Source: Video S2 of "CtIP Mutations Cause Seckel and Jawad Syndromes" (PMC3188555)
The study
The authors look for CtIP gene mutations in families with inherited microcephaly, and use patient lymphoblasts and human cell lines to test how a CtIP protein lacking its C-terminal end affects the response to DNA damage.

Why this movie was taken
It is one of a pair; Video S1 shows full-length CtIP and this one the C-terminally truncated form (CtIPΔC). The cells are live human U2OS osteosarcoma cells stably expressing siRNA-resistant GFP-CtIPΔC (green). In the matching figure endogenous CtIP was depleted by siRNA two days earlier; the video caption does not say so for this clip, so this is likely but unsure. Cells were pre-sensitised with BrdU for 24 h, then a 405 nm laser was scanned through chosen parts of the cells (about 250 ms exposure) to damage DNA locally. Single confocal channel, one panel, 37°C, 20 frames taken at maximum acquisition speed. The frame interval, total time and scale are not given, and no clock is printed.

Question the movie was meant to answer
Does the distribution of the truncated CtIP change after local laser damage, and if so where and how fast?

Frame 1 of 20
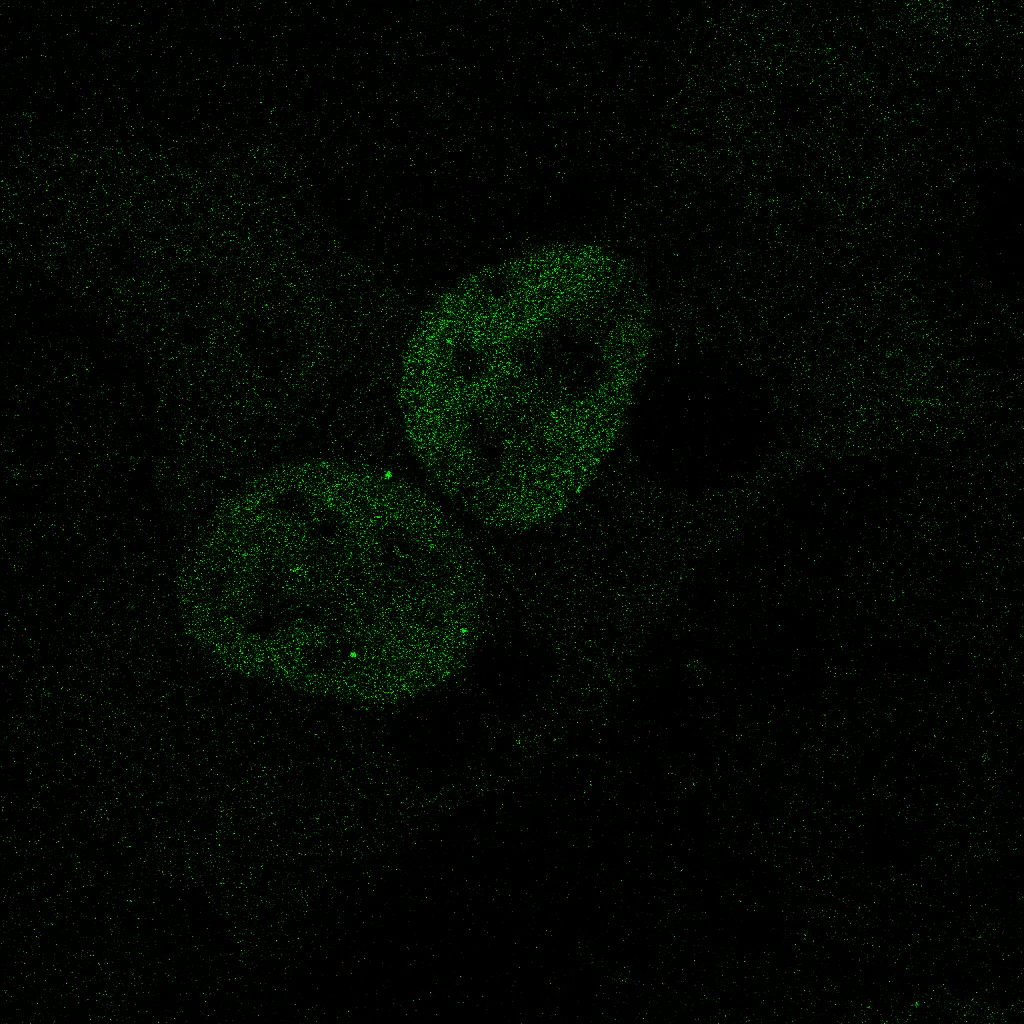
CtIP helps a cell commit a broken chromosome to homologous recombination. Working with the MRE11-RAD50-NBS1 nuclease complex, mainly in S and G2, it starts trimming break ends into single-stranded DNA, which RPA coats and which activates ATR signalling. CtIP's C-terminal end resembles yeast Sae2, carries CDK and ATM/ATR phosphorylation sites, and is known from other work to be needed for resection (PMC10706839). The truncated protein here lacks that end, so the experiment asks whether CtIP can still find damage without it. BrdU in the DNA makes the 405 nm laser produce breaks along the scanned path, and recruitment would appear as GFP-CtIPΔC building up there.

For now, GFP-CtIPΔC is spread through the nucleoplasm of two neighbouring U2OS cells, with only faint signal outside, so the truncated protein enters and stays in the nucleus. The rounded dark areas are probably nucleoli, which exclude it. This is probably not an undamaged baseline: a dim zone crosses each nucleus, oblique and deep in the upper one (about 40% of the flanking signal) and broader, shallower and straight across in the lower one. Such tracks are what the 405 nm scan would leave by bleaching GFP moments earlier, and the companion clip of full-length CtIP opens in the same way. No GFP-CtIPΔC has yet built up along them. The lower nucleus has a few compact foci, possibly spontaneous damage, replication-associated sites or aggregates.

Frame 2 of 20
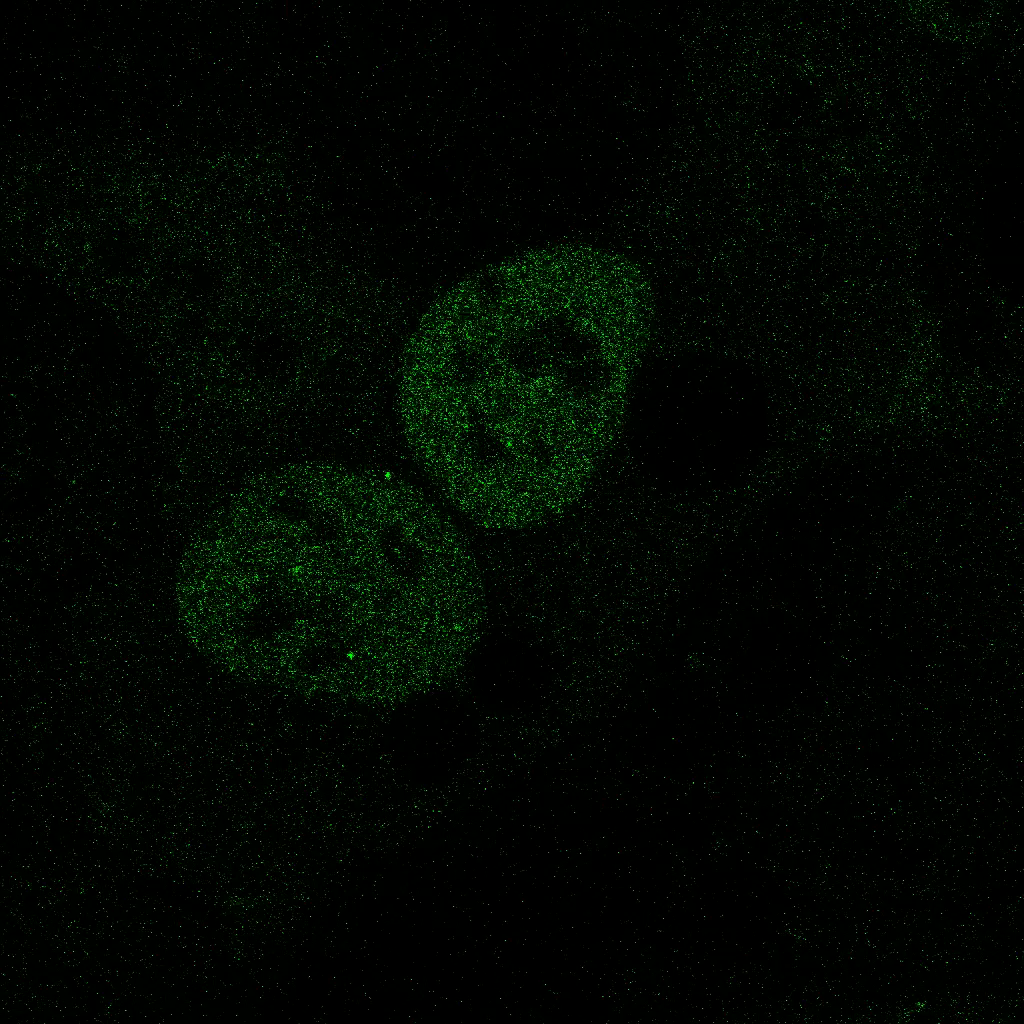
GFP-CtIPΔC has refilled the dim tracks in both nuclei within one frame, which shows that most of it is mobile. In frame 1 the upper nucleus had a deep oblique track and the lower nucleus a broader, shallower one running straight across; both are now level with the surrounding nucleoplasm, while the flanks of the upper nucleus have lost about a tenth of their signal. The simplest reading is that the 405 nm scan had just bleached GFP along its path, and unbleached molecules then diffused in from the flanks. A focus shift could add to the change, but would not erase a track-shaped deficit in two nuclei at once.

Filling in to the level of the surroundings is diffusion, not recruitment: neither nucleus shows a clear band of GFP-CtIPΔC above the nucleoplasm. The probable nucleoli still exclude it. Two foci in the lower nucleus persist, one near its edge has faded and a small one is visible in the upper nucleus; such isolated spots could simply be entering or leaving the optical section.

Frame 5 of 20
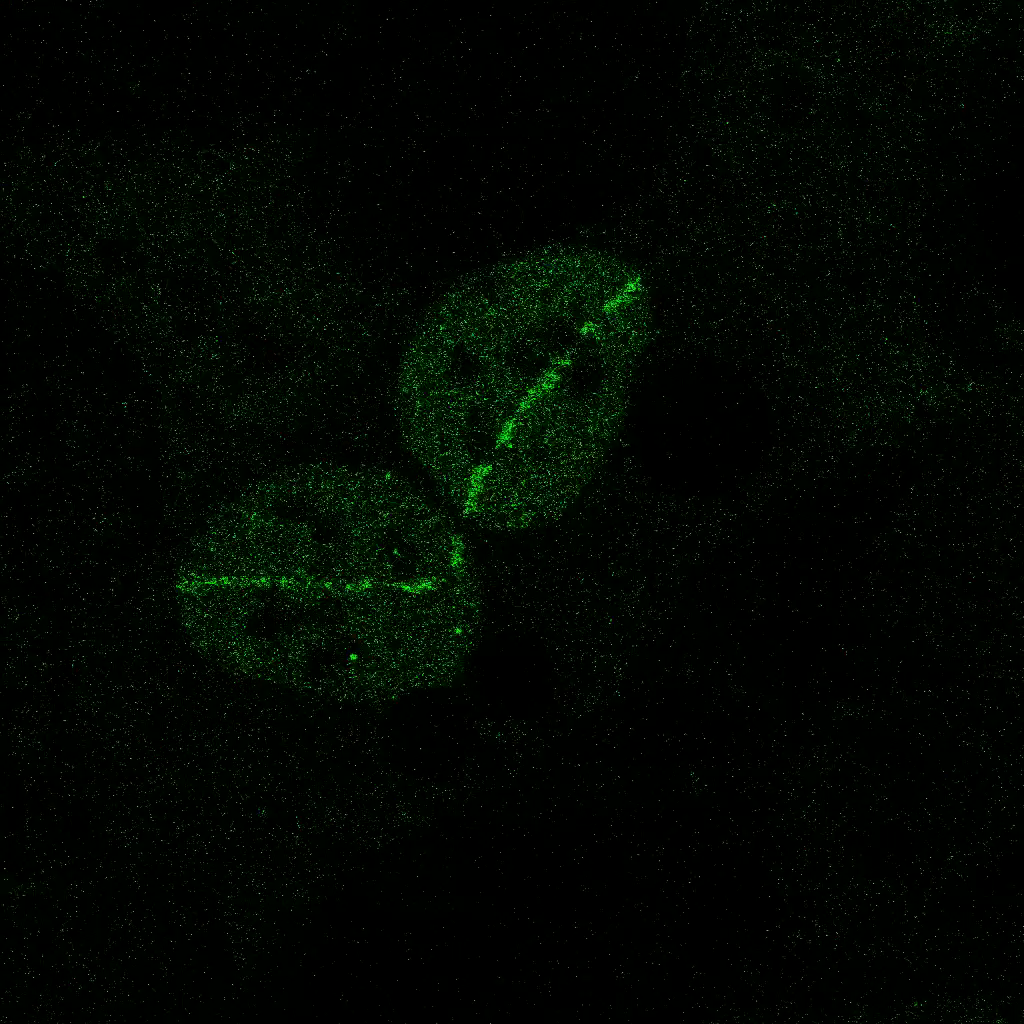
GFP-CtIPΔC is now being recruited to the damaged chromatin, so this protein can find laser lesions without its C-terminal end. A faint line appears in both nuclei at frame 3, roughly a third above the nucleoplasm, and stands about 2.5 times above it by frame 5. Diffusion alone cannot explain that; arriving molecules must be held there. In other work a damage-recruitment motif lies in CtIP's central region (residues 509-557), whereas the main DNA-binding region is at the C-terminal end (PMC11317151). If this truncation spares the motif, retention probably relies on it or on partners such as NBS1.

The lines follow the middle of the tracks that were dim at frame 1, in both nuclei, which ties them to the laser path. The lower line runs across its nucleus and turns near the edge toward its neighbour, as one path through both cells would. The line breaks where it meets probable nucleoli in the upper nucleus, which fits retention on nucleoplasmic chromatin. The upper nucleoplasm dims by about a tenth, the lower one hardly; neither nucleus as a whole loses signal, so redistribution probably outweighs imaging bleach.

Recruitment does not show that these ends are being resected.

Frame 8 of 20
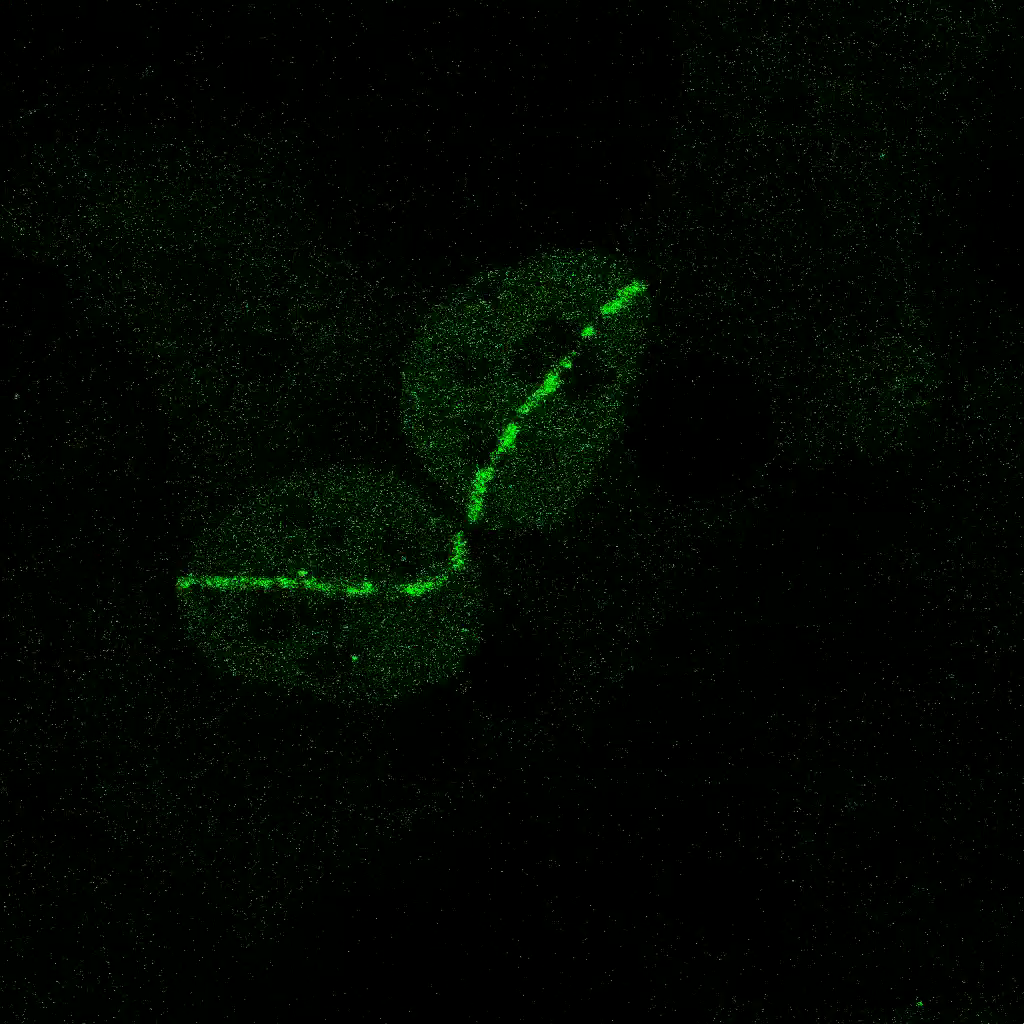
GFP-CtIPΔC is still loading onto the damaged chromatin faster than it leaves, so recruitment has not reached a plateau. The line brightens in both nuclei from frame 5 to 8, by roughly three quarters above the nucleoplasm, while the surrounding nucleoplasm dims slightly; since imaging should bleach bound GFP too, new molecules must be arriving from the mobile pool. The line barely widens, which suggests retention near the lesions. In other work, γH2AX and MDC1 spread over far longer stretches of flanking chromatin, though light microscopy could miss modest spread.

Weak stretches of the line are filling in, yet it stays beaded, thinning or breaking at probable nucleoli and stopping between the nuclei. The beads probably reflect uneven chromatin or break density.

A small spot beside the lower line is clear from frame 6 and brightens alongside it. A weak focus already sat there in frames 1-4, before or just as loading began, so it is probably a pre-existing CtIPΔC assembly close to the laser path, rather than damaged chromatin displaced from the line.

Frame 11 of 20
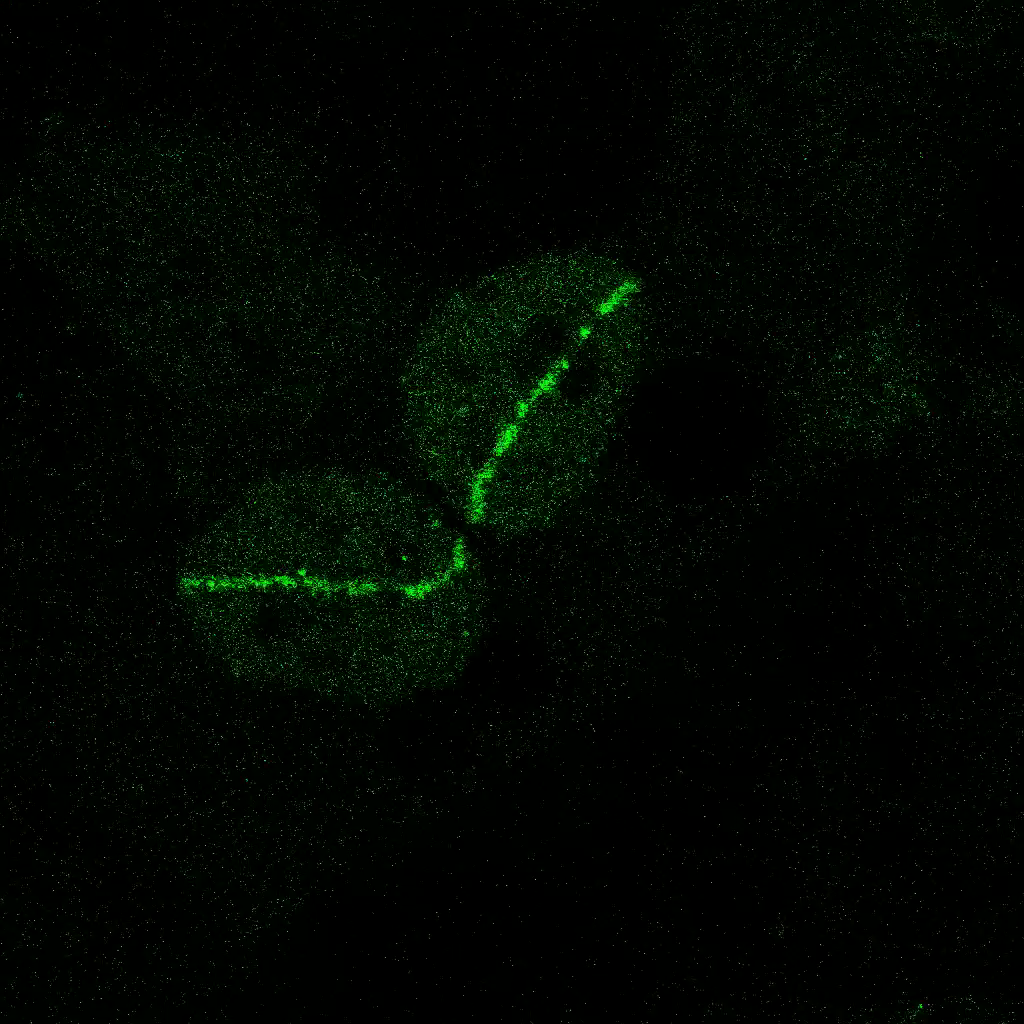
Recruitment of GFP-CtIPΔC appears to be levelling off: the lines in both nuclei gain only slightly up to frames 9-10 and are back near their frame 8 level at frame 11. Arrival and release at the lesions may be nearing balance as binding sites fill, although bleaching of bound GFP could hide slow further loading. A mobile pool remains in the nucleoplasm, so the protein has not simply run out.

The lines stay narrow, so retention still shows no visible spread into flanking chromatin. The one clear gap in the lower line sharpens at frames 9-10 and is partly bridged again at frame 11, which looks more like a wandering optical section than late loading. Other signs agree: some probable nucleoli in the lower nucleus fade from view, its isolated focus away from the line disappears, and faint spots appear near its upper edge. I would therefore not read those foci as assembling or dissolving. The spot beside the lower line keeps its position, which suggests it is attached to chromatin.

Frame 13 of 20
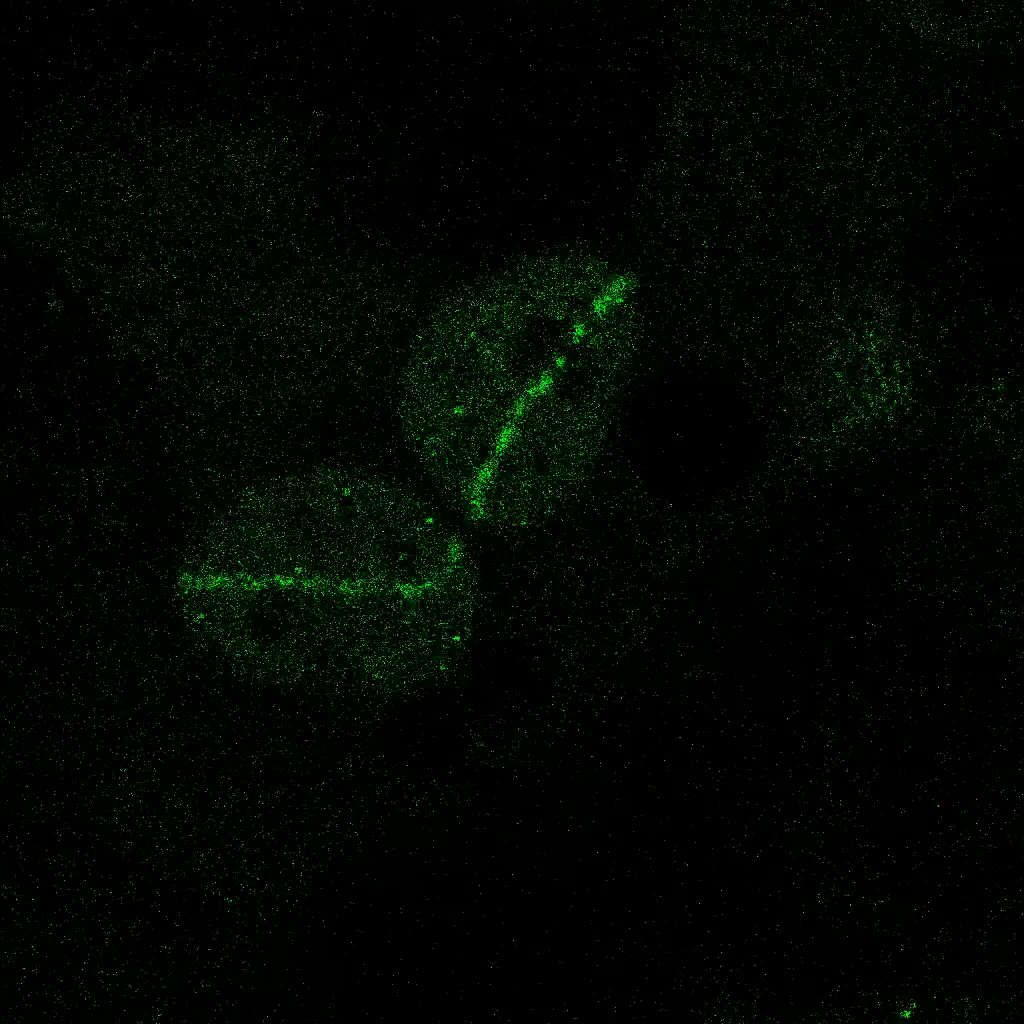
GFP-CtIPΔC stays on the damaged chromatin in both nuclei, but the fall in signal along the lines is probably not the protein letting go. The lines dim and soften between frames 11 and 12, losing about a third of their height in the upper nucleus and nearly half in the lower, and change less by frame 13. At the same time, foci away from the lines appear or sharpen in both nuclei, the probable nucleolus beside the upper line becomes less distinct, and a granular patch outside the targeted nuclei, probably cytoplasm beside them, gains signal. Release from lesions would not explain these changes together, whereas a shift of the optical section would, if the laser damage is densest near its own focal plane. Some release or bleaching of bound GFP could still contribute.

The lines keep their course and their breaks at probable nucleoli, so the protein remains held locally; the slightly fuzzier edges are more likely defocus than spread along chromatin. The new foci may be pre-existing CtIP assemblies coming into view. Line brightness is now a poor guide to whether binding has reached a plateau.

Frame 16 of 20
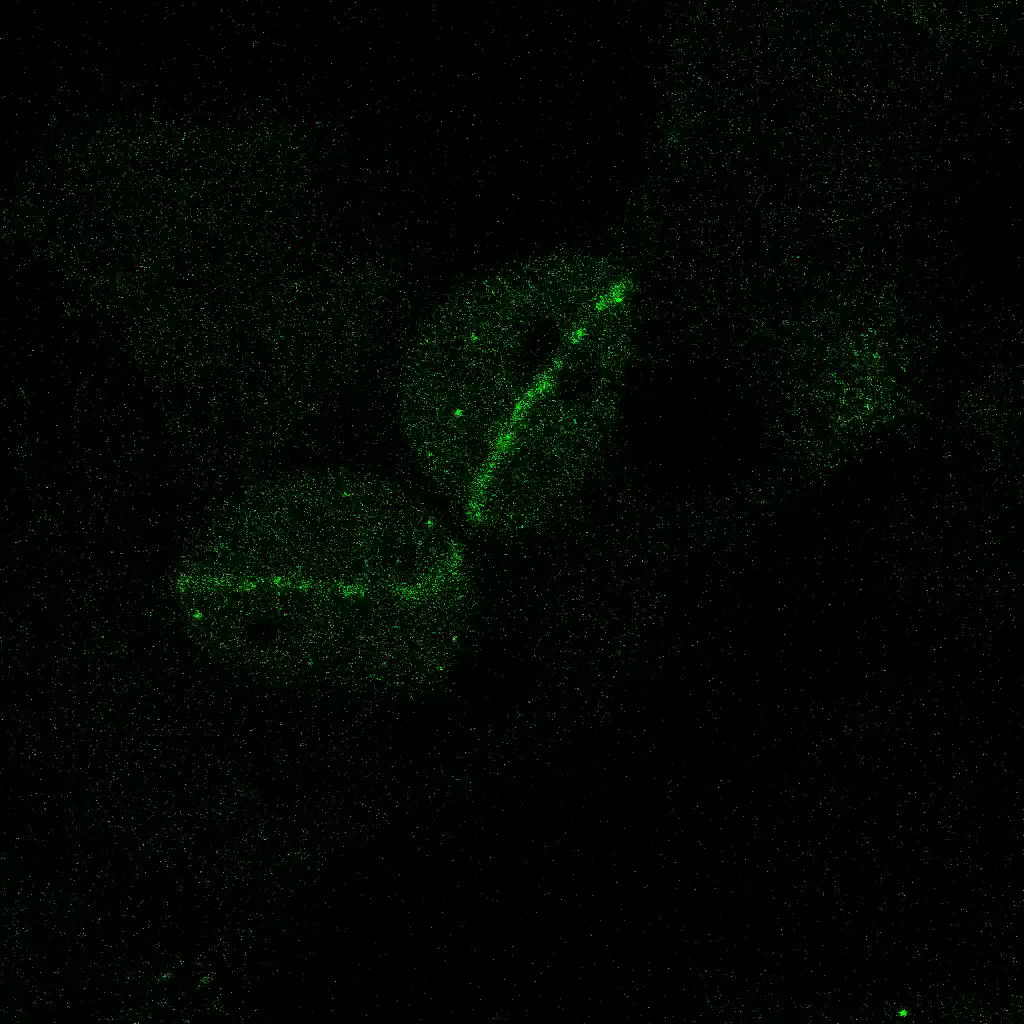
GFP-CtIPΔC remains held on the damaged chromatin, with no clear new phase of loading or release. In the upper nucleus the line nearly keeps its brightness, course and narrow width through frame 16, even as imaging continues. Without its C-terminal end, then, CtIP can persist at lesions as well as reach them, though this cannot tell whether individual molecules stay put or exchange rapidly with the nucleoplasmic pool.

The upper line threads between two probable nucleoli, now distinct again, and its thin stretch there probably marks a narrow strip of chromatin between them. The lower line is somewhat weaker and more diffuse, and a gap reopens in it. Local release is possible, but foci brighten at one side of that nucleus and fade at the other, so tilt or focus drift is at least as likely.

The spot beside the lower line is not distinct at frames 15-16. The line next to it is also diffuse then, so the spot may only have left the optical section; its disappearance says little about whether it is attached to chromatin.

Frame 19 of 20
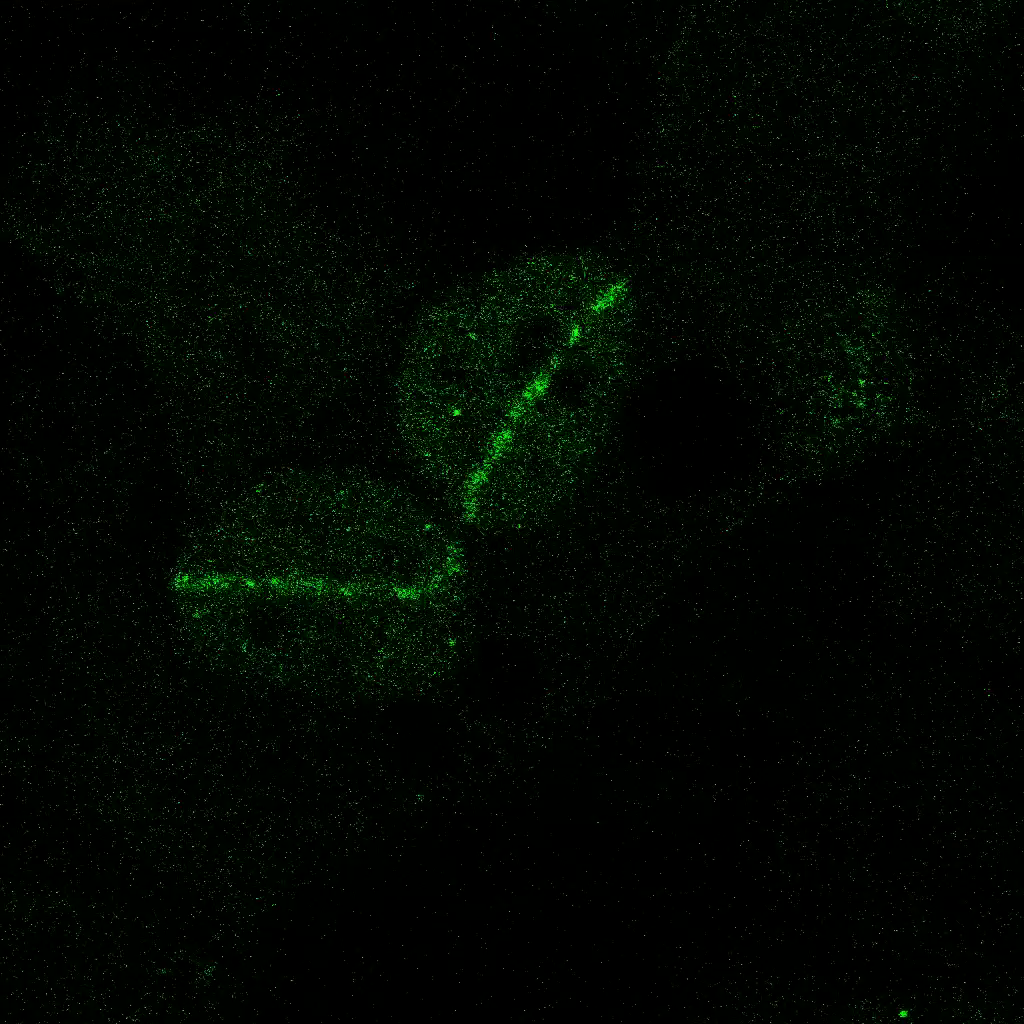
GFP-CtIPΔC is still held on the damaged chromatin, and both lesions look essentially stable. The upper line keeps its brightness, course and breaks at probable nucleoli through frame 19. The lower line was diffuse at frame 17 but is sharper and more beaded by frame 19, while the gap seen at frame 16 partly fills and wavers. The spot beside the lower line is visible again at frame 18, still next to the same stretch of line although the nucleus has shifted, which fits a fixed position on chromatin. Such quick reversals, with a focus near the line fading and the granular patch outside the nuclei dimming, point to a shifting optical section and argue against the local release I considered at frame 16.

One caveat concerns how the truncated protein gets there. In other work, CtIP assembles into tetramers through its N-terminus (PMC6344080), and a similar C-terminal truncation still forms them (PMC11317151). If depletion of endogenous CtIP was incomplete or absent here, full-length partners could help carry it to breaks, so independent recruitment is likely but not proven by this clip.

